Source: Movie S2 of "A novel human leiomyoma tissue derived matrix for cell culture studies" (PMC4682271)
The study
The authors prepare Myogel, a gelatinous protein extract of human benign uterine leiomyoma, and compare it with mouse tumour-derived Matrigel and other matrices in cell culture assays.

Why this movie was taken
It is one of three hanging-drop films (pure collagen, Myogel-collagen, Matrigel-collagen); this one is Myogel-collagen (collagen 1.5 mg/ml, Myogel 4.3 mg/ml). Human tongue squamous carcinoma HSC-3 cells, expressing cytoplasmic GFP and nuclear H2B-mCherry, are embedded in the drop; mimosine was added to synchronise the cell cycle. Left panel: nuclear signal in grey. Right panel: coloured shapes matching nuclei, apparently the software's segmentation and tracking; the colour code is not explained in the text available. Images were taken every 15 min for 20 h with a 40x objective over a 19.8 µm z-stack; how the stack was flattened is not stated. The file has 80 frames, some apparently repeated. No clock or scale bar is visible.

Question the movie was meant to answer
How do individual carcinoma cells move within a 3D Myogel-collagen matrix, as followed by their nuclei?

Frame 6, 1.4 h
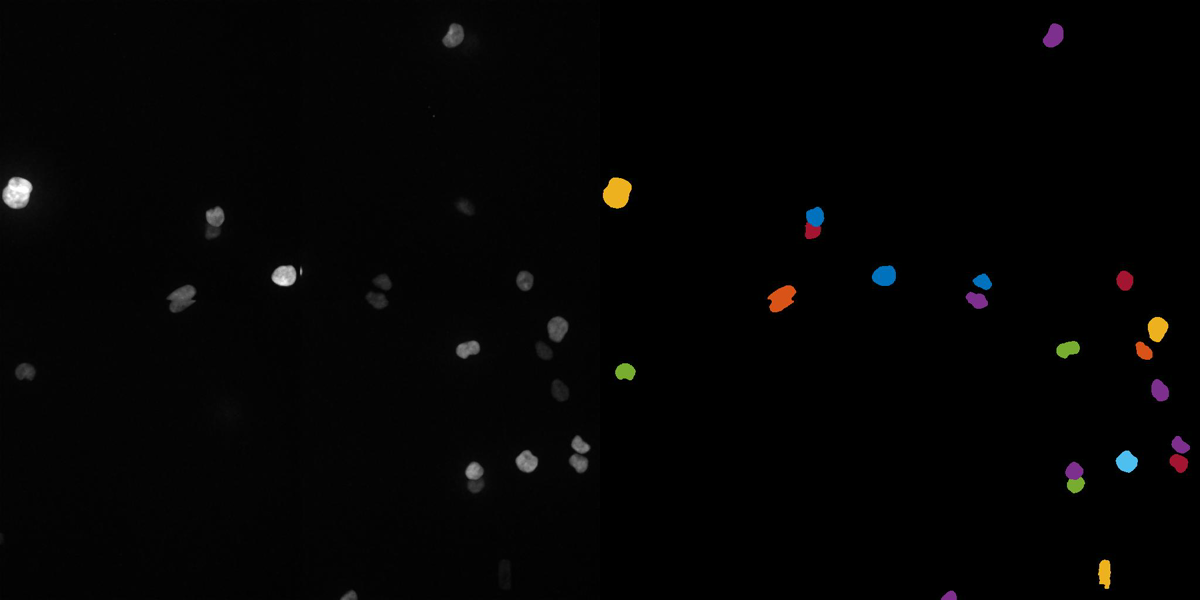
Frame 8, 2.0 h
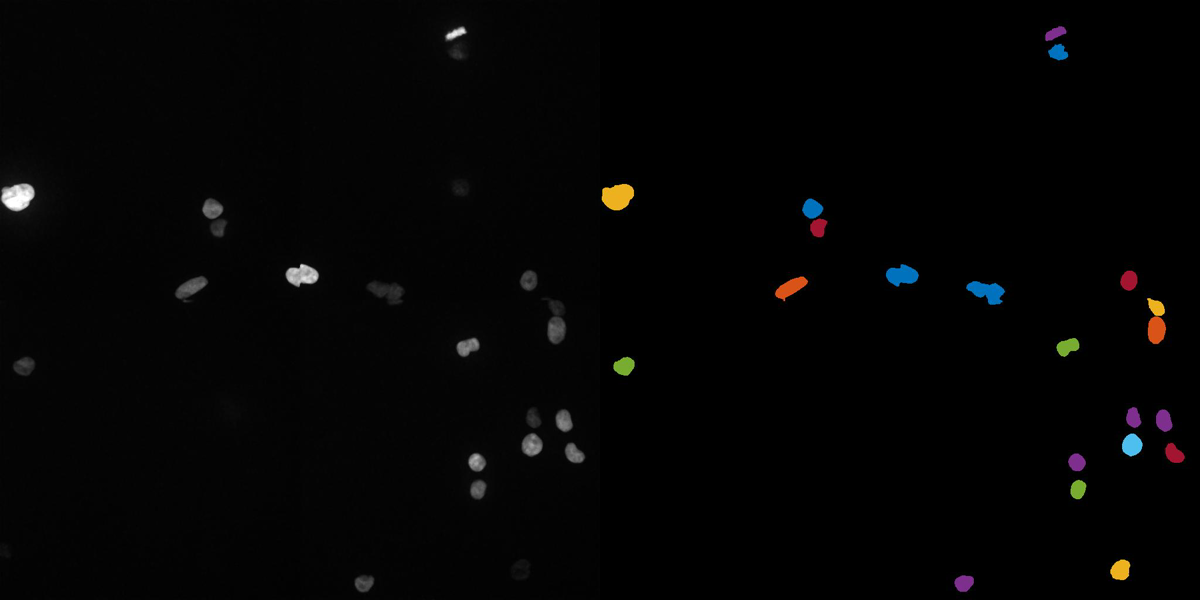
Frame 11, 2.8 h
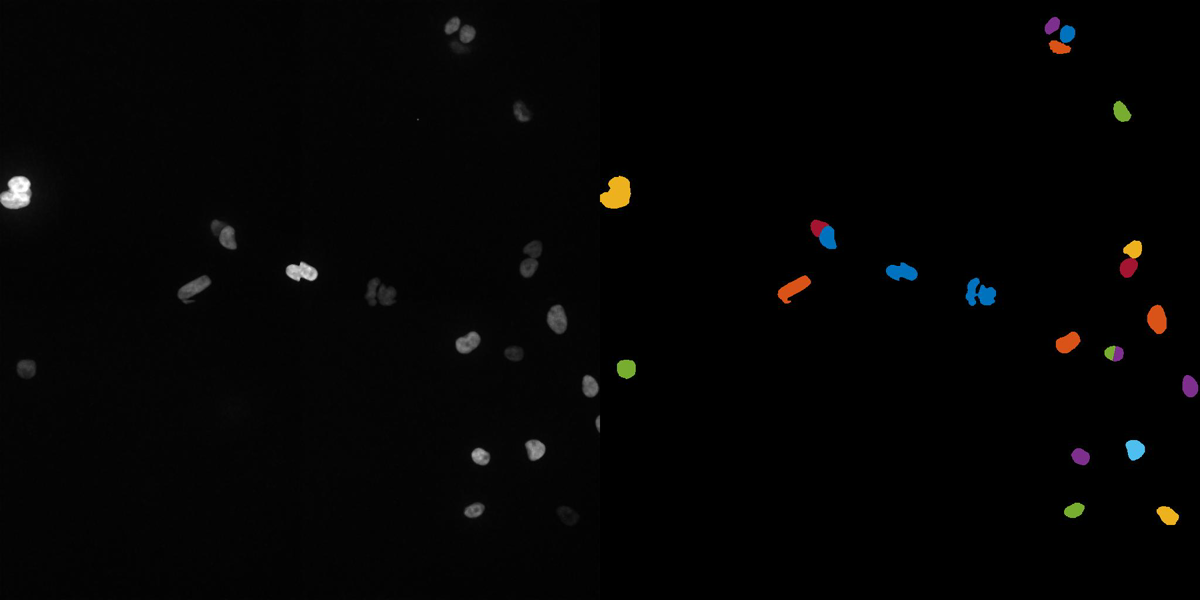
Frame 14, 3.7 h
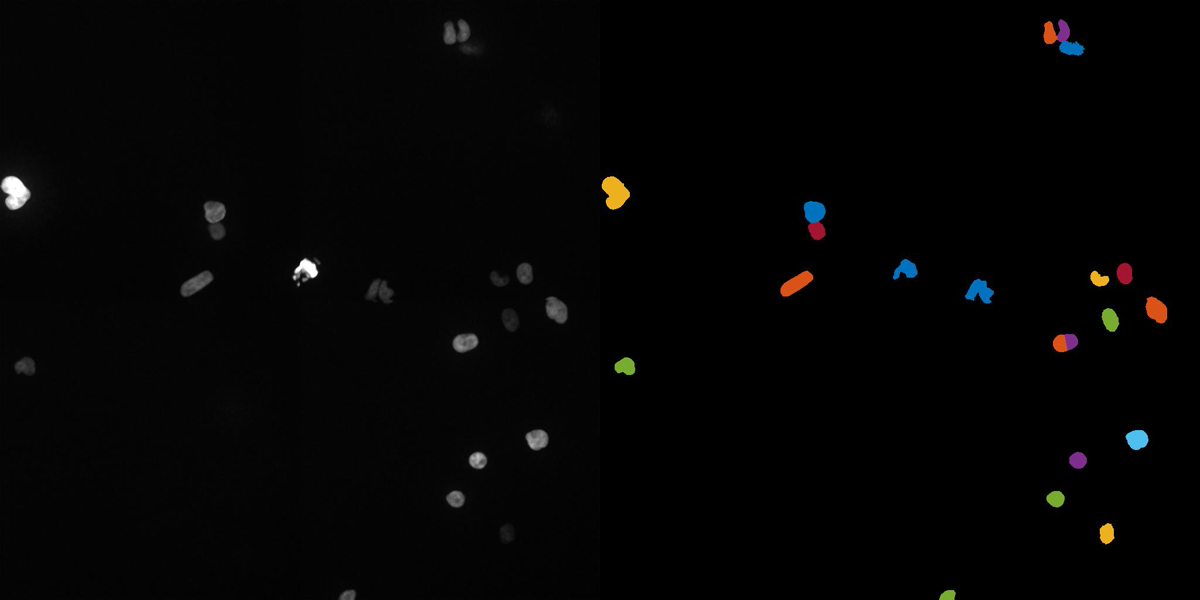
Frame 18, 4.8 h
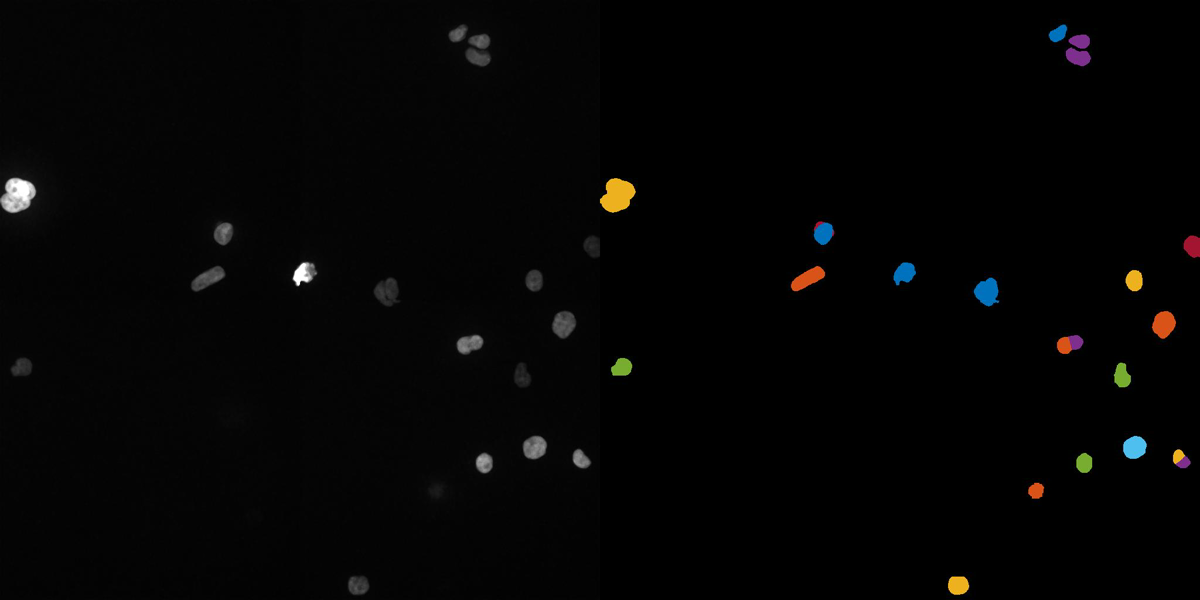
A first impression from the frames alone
Sister carcinoma cells stay together for many hours and keep turning around each other. Seen: the faint central daughters remain adjacent for about 18 h and the right-hand daughters for about 8 h. The line joining their nuclei keeps swinging while each pair barely translates. In the same gel, other sisters part within 1–2 h and single cells run several nuclear diameters. Known: rotation of small cell groups in basement-membrane-like gels is described for non-malignant epithelial cells and is often weakened in malignant ones. Inference: carcinoma sisters may form a rotating doublet when a bridge, adhesion or tight pocket in the gel holds them, turning motility into rotation. The frames do not show whether rotation is persistent in one direction or only rocks back and forth.

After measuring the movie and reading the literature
Paired tongue cancer nuclei keep turning in gels
Two pairs of sister tongue-cancer nuclei in a Myogel gel stayed pressed together for about 9.5 and 19 hours while the line joining them kept swinging, but steady one-way turning could be shown in only one of six measured pairs, and that one was in a different gel (Matrigel).

The finding has a solid part and an unproven part. The two Myogel sister pairs (2 of 2) stay together and keep changing orientation. That they rotate in one direction is not shown (0 of 2), and the tests needed - 3D angles, faster frames, a cytoplasm or membrane label - cannot be run on flattened nuclear films taken every 15 min.

The central pair is born at frame 4 and is still adjacent at frame 80, about 19 h; the right pair lasts from frame 42 to the end, about 9.5 h. Spacing is 14-15 px, about one nuclear diameter. The joining line changes by 47-49 degrees per frame, no different in size from random orientations (45), against 14 in a wider, steady collagen pair. Some scatter in the central pair comes from a stitching seam, overlap and dimming; the right pair is cleaner. Two statements fail or weaken: both pairs travel about 80 px, 4-5 nuclear diameters, and the other sister pair I followed parted after 2-3 h, rather than 1-2 h.

One pair of six gives a direction. In Matrigel-collagen, a bright and a dim nucleus allow full-angle tracking: 28 of 31 usable steps in frames 16-55 are counter-clockwise, mean 88 degrees, roughly one turn per hour; 12 of 13 earlier steps are clockwise. I chose the split after seeing the data; without it, 30 of 45 steps are counter-clockwise, R=0.33. The change of direction could be an axis tipping in projection. Film timing is uncertain (97 frames against a stated 20 h). The second Matrigel pair shows no in-plane direction but alternates between edge-on and overlapped views. The modulo-180 test missed the turning in the first pair, so its null in Myogel is uninformative; the right Myogel pair has one borderline clockwise run.

Two apposed cells is the likeliest reading, but a binucleate cell or a cell within a cell is not excluded. No cause - bridge, adhesion or gel pocket - is tested. The Matrigel pair's origin is unknown and its unequal brightness argues against sisters, so its turning may not bear on divided cells.

The paper plots only mean nuclear speed (Figure S2), and its passages and method supplement say nothing of pairs or turning. Collective rotation is known in colon carcinoma colonies in 2D (PMC9943890) and in normal mammary organoids; the 2012 breast-cell paper could not be opened. What remains new is one HSC-3 pair turning persistently: a new case of a known kind, of modest interest.

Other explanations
What the pairs are:
1. Binucleate cell with tumbling nuclei (about 25%). For: very close, moulded nuclei. Against: the visibly unequal brightness of the Matrigel pair suggests two unrelated cells (inference; ratio not measured). Not excluded for either Myogel pair.
2. Cell-in-cell, entosis (about 10%). For: a crescent nucleus wraps a rounder one in Matrigel. Against: the crescent shape comes and goes and both nuclei deform.
How the Myogel pairs move:
3. Undirected tumbling or rocking (about 50%). For: null direction tests. Against: those tests also fail on a pair shown to turn persistently; one short clockwise run in the right pair. Rejected only for the upper Matrigel pair.
4. Projection or segmentation artefact as the whole cause (about 5%). For: seam, overlap and dimming in the central pair. Against: clearly separated nuclei change orientation between consecutive frames in the right pair; a steady pair reads as steady.
5. Whole-gel rotation: not measured. By eye the other nuclei in the Myogel field show no common rotation.

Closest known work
Nearest opened: PMC9943890 (passages; abstract). Human colon adenocarcinoma T84 colonies rotate collectively without confinement. Same: carcinoma-derived cells rotate together. Differs: flat, many-cell colonies.
PMC10903482 (opened, only references returned; abstract): persistent rotation in alveoli of primary human mammary organoids in collagen. Differs: normal, multicellular.
PMC4686989 (passages): model of coherent rotation in confined sheets and its dependence on cell contacts, with cancer invasion discussed. Differs: simulation.
PMC10259515 (abstract only): sibling hair-cell pairs rotate by up to 180 deg in zebrafish. Same: sister pair. Differs: half a turn, in vivo, not tumour.
PMC3277511 (Tanner 2012, coherent angular motion in glandular tissue): tried, not readable. Its likely content on two-cell rotation and loss in malignant cells is memory only, a lead and not a test.
Wang 2013, mammary acini rotation and laminin: seen only as a reference, not opened.
Left as new: one HSC-3 pair in Matrigel-collagen with measured persistent turning, and two Myogel sister pairs that stay together and reorient.

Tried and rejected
The first run on the right pair used a wrong start position and followed other cells; discarded and redone. Modulo-180 direction test: negative in 6 of 6 pairs, including the one shown to turn persistently by oriented tracking, so it lacks power here. Identity by brightness in the right Myogel pair failed. The collagen pair after frame 73 was dropped because one nucleus left the measuring window. Oriented tracking of the Matrigel pair was stopped at frame 55-56, where depth loss blurs it, and 8 of 39 steps in frames 16-55 were unusable. Windowed tests in a check use a random-angle null: high R with a mean near zero means a slow axis rather than turning; the central pair showed no significant run (p=0.30 and 0.08), nor did the upper Matrigel pair (p=0.18 and 0.13).

